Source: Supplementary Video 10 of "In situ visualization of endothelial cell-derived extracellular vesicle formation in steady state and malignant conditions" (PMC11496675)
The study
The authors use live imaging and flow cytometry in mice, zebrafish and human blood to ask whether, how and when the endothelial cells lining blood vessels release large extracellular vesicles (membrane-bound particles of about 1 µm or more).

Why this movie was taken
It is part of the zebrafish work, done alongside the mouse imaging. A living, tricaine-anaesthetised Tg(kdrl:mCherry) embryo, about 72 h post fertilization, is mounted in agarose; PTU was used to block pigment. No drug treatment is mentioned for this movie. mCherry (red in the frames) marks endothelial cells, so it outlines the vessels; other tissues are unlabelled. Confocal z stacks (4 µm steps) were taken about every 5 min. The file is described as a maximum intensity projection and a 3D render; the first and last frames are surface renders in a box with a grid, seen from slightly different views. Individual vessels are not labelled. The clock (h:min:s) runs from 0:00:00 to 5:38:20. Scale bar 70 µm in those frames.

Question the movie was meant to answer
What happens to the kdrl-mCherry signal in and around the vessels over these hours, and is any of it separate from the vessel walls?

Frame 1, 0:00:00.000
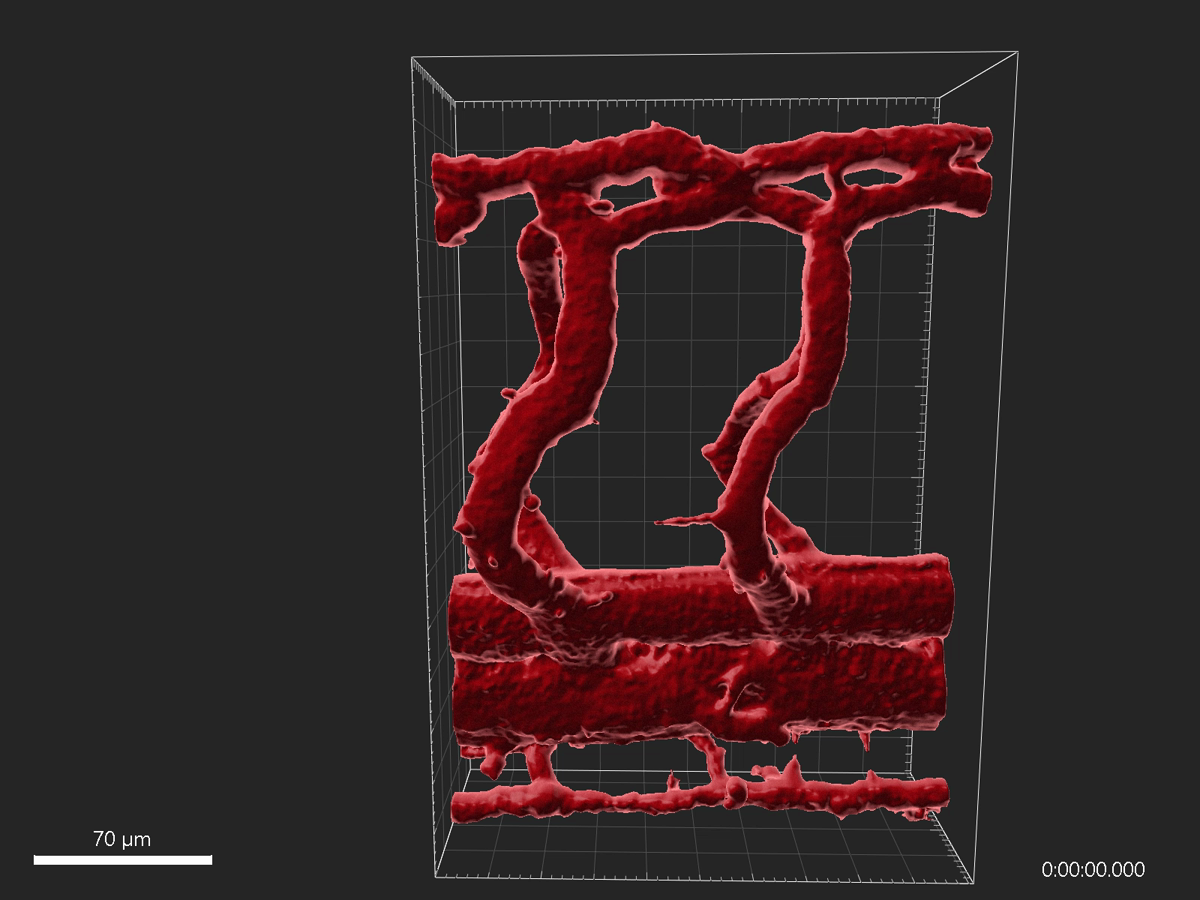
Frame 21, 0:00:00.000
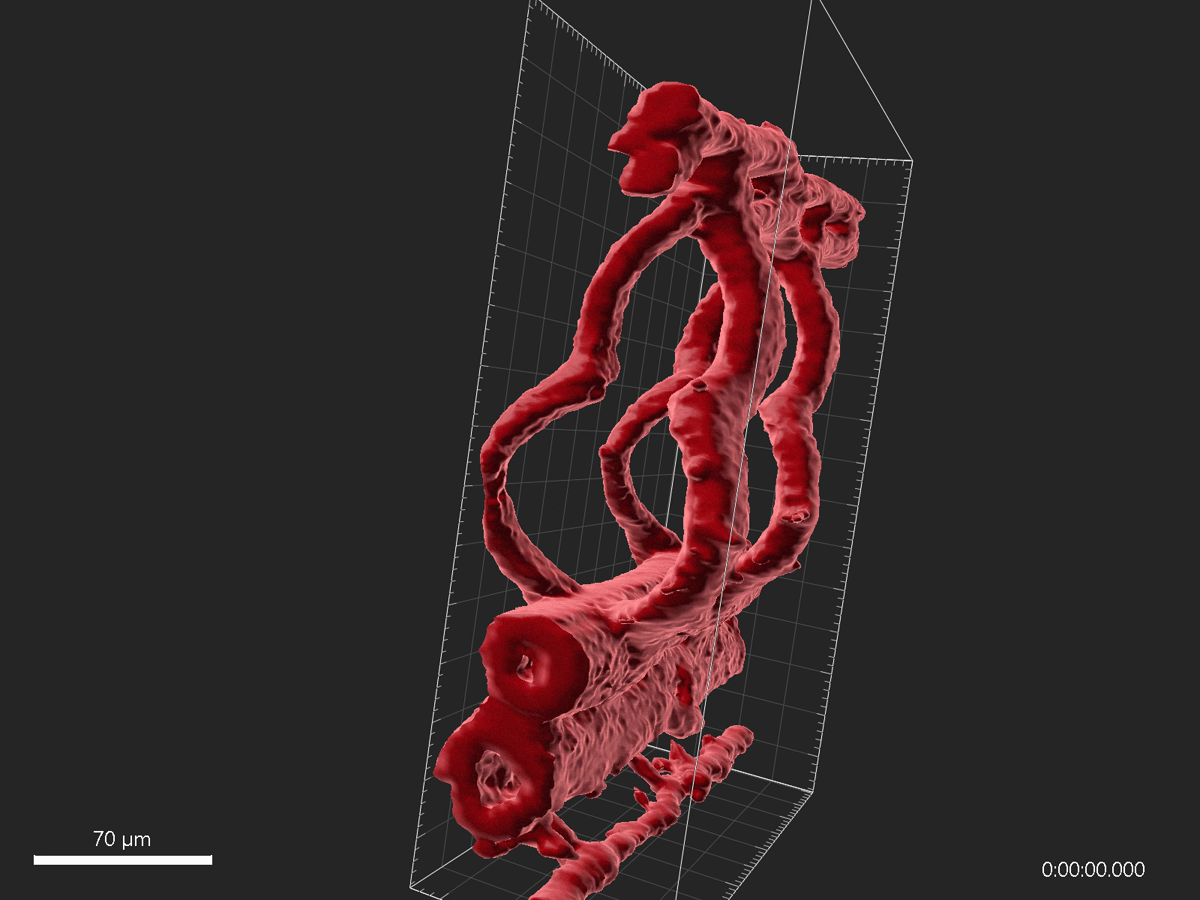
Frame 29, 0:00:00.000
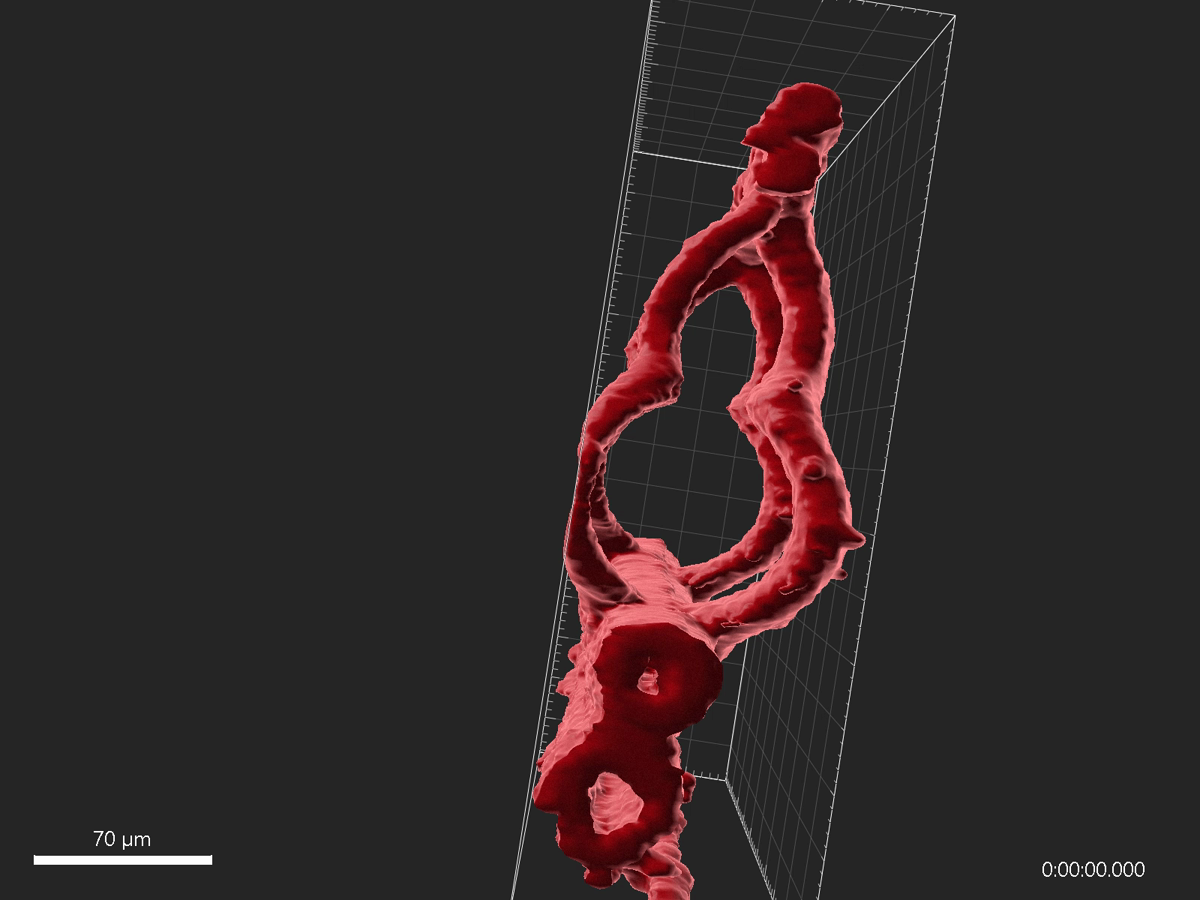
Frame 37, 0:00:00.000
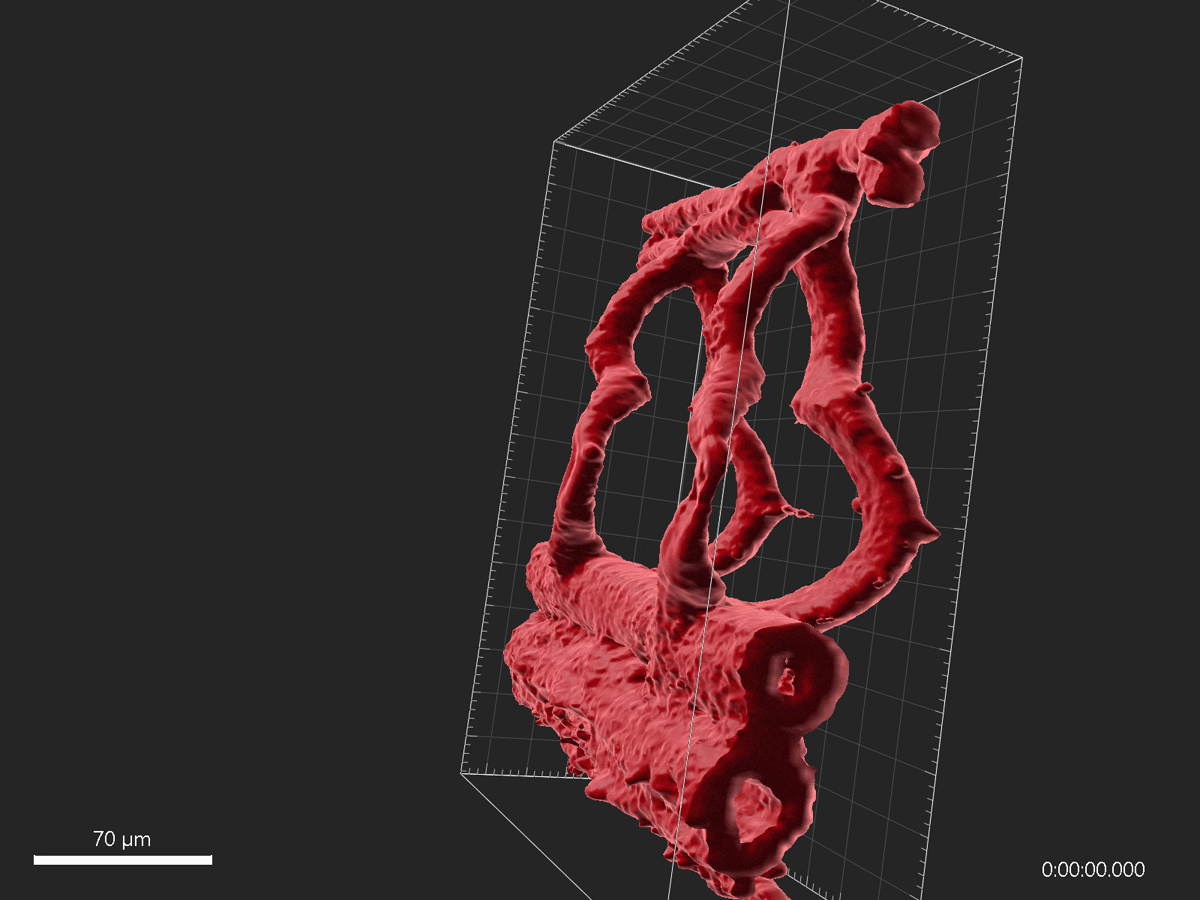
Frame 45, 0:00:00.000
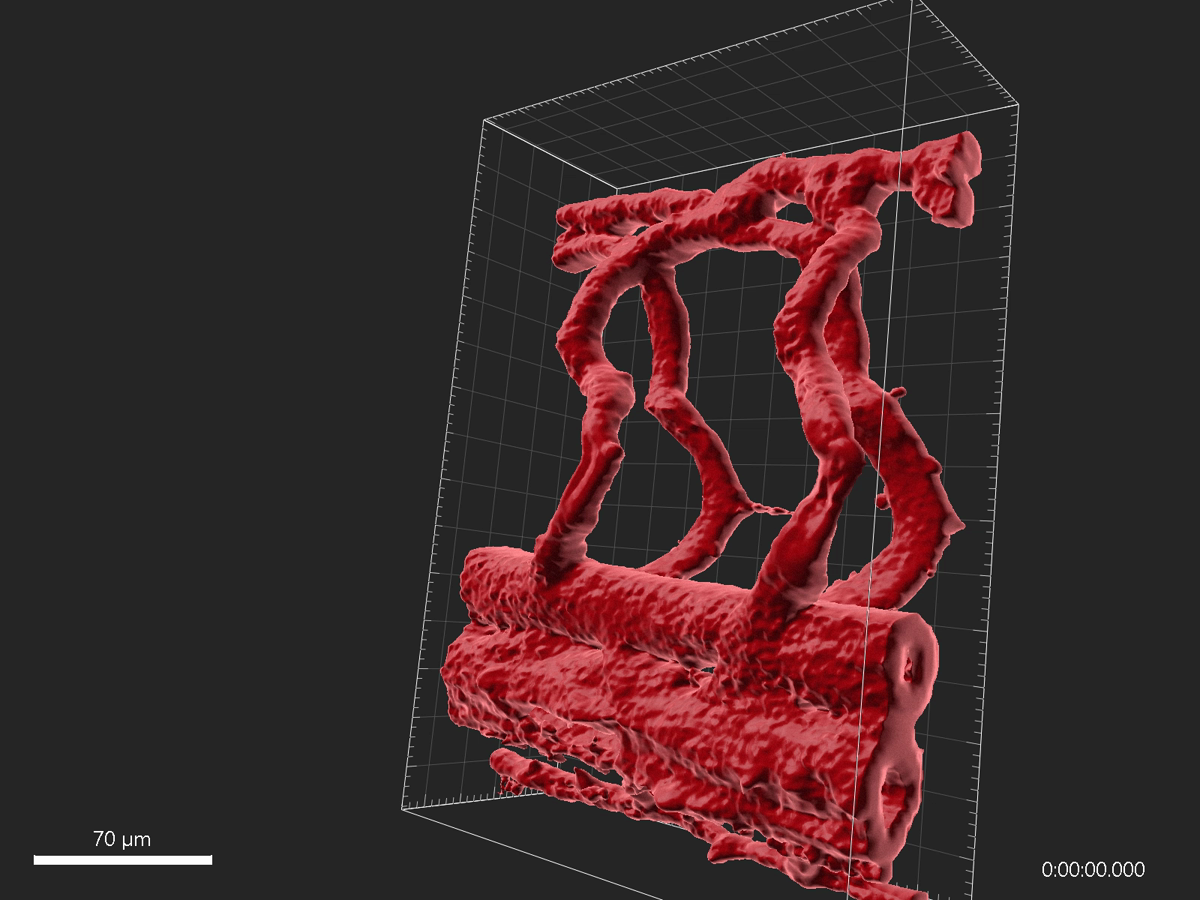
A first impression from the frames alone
Facing spikes at 0:00 are replaced by a complete vein-to-gut-vessel bridge at 5:38. The first surface shows short opposing spikes from the vein and the ventral vessel, just beyond an existing bridge. The last surface shows a full branch at the matching site, next to the retained older bridge. Tip-to-tip contact and fusion within about 5.6 h would be a clear gain in connectivity, in a region where other work derives gut vessels from the floor of the vein. The intermediate steps were not shown, and a dim link could already have existed.

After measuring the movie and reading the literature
A faint vein-to-gut-vessel thread becomes a branch
At one site in one three-day-old zebrafish embryo, two facing spikes with at most a very faint thread between them at the start are replaced 5.6 hours later by a full branch joining the main trunk vein region to the small vessel below it; how this happened was not filmed.

First, what cannot be shown. The region is out of view between 0:00 and 5:38, so contact, fusion and the side that grew are unseen; there is no junction or flow marker and no second zebrafish movie. And one test went against the headline: the gap at 0:00 is not empty.

Below the trunk vein runs a thin vessel, probably the supraintestinal artery (inferred). At 0:00 two complete links join it to the vein, and farther right two spikes face each other across about 7 µm. At 5:38 the old links remain and a full-width third link stands at this site, matched to about 4 µm by spacing. This is 1 of 2 clearly facing pairs in 1 embryo. The other pair ended as a broken chain.

Because surfaces depend on a threshold, I measured the unthresholded render. The site's median rose from 0 to about 5, reaching the level of the neighbouring old link (3.3-4.0, then 5.0-5.5), with blank tissue at 0. The vein dimmed (58 to 36), although the two old links rose by 20-50%. A stricter path test then found a faint continuous column across the gap at 0:00: minimum 1.1, against 0.0 at five blank sites and 4.2 at the old link. It is either a thin thread, such as a filopodial contact, or blur between two tips. So the surface's clean gap overstates the change. What is seen is a trace becoming a branch. First contact during the movie is about as likely as thickening of a thread already there.

At 5:38 the branch meets the vein side in 12 of 12 views, but over a small angle. A curved bright strand on the vein's face ends in a lobe just above it, so the branch might continue towards the aorta.

The source passages searched, Fig. 2, Supplementary Fig. 7 and the review file do not report this. The nearest opened paper filmed gut-vessel sprouts joining the aorta between about 71 and 83 hpf, overlapping this window. Vein-floor sprouts founding the gut vessels and the steps of sprout fusion are also known.

Conclusion: a branch became established here (about 0.8), most likely ordinary developmental joining. Tip-to-tip meeting of the two spikes during the movie is about 0.2. Raw stacks at every time point would settle whether the thread was already a link.

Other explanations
1. A thin link already existed at 0:00 and thickened or brightened (about 0.4; now level with first contact in the movie). For: faint continuous column, 1.1 against 0.0 at 5 of 5 blanks. Against: only about a quarter of old link 2, and blur between two tips could give it.
2. Surface threshold artefact alone (0.05). For: a sub-threshold trace was hidden by the first surface, and the old links also rose 20-50%. Against: the site rose about fivefold in the unthresholded render while vein brightness fell.
3. A neighbouring or different-depth branch moved into the site (0.1). For: 5.6 h unseen; side lobes near the site at both times. Against: spacing to the old links kept.
4. Overlap in projection at the upper end (0.1). For: the 5:38 views span a small angle only, and a bright lobe of the vein lies over the top of the branch. Against: joined in 12 of 12 views.
5. The branch continues along the vein's side to the aorta and is not a vein link (0.3; concerns the target, overlaps the best explanation). For: bright curved strand on the vein face ending in a lobe just above the branch, and published aorta links. Against: continuity not resolved.

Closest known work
PMC13511000 (opened), the nearest: PCV-derived gut endothelium sprouts at about 71 hpf, contacts the dorsal aorta and forms a lumenised link by about 83 hpf. Same: stage, upward joining of gut vessel to axial vessel within hours. Differs: target is the aorta, tip-to-tube, intermediate stages shown. 
PMC4689221 (opened at passages): vein-floor sprouts at about 32 hpf quickly anastomose and found the gut vessels. Same region, earlier stage. 
PMC4401649 (opened at passages): fusion and pruning of sprouts in the subintestinal vein at about 36-84 hpf, with junction markers. Same process, but within the plexus. 
Left as new, if anything: one possible late link at the vein itself, with spikes visible on both sides; vein against aorta as the target is unresolved.

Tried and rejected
Rejected: my own first statement that the gap was empty at 0:00 (mean-based path test, a check, found a faint thread). Threshold artefact alone: unlikely, from the unthresholded volume. Global brightening: not seen. Wrong-site matching: about 4 µm agreement. Could not be run: intermediate frames (out of view); raw-stack depth of spikes and thread; junction, lumen or flow tests. Inconclusive: alignment of spikes in depth at 0:00; following the branch to the aorta; large-angle view at 5:38 (not in the file).

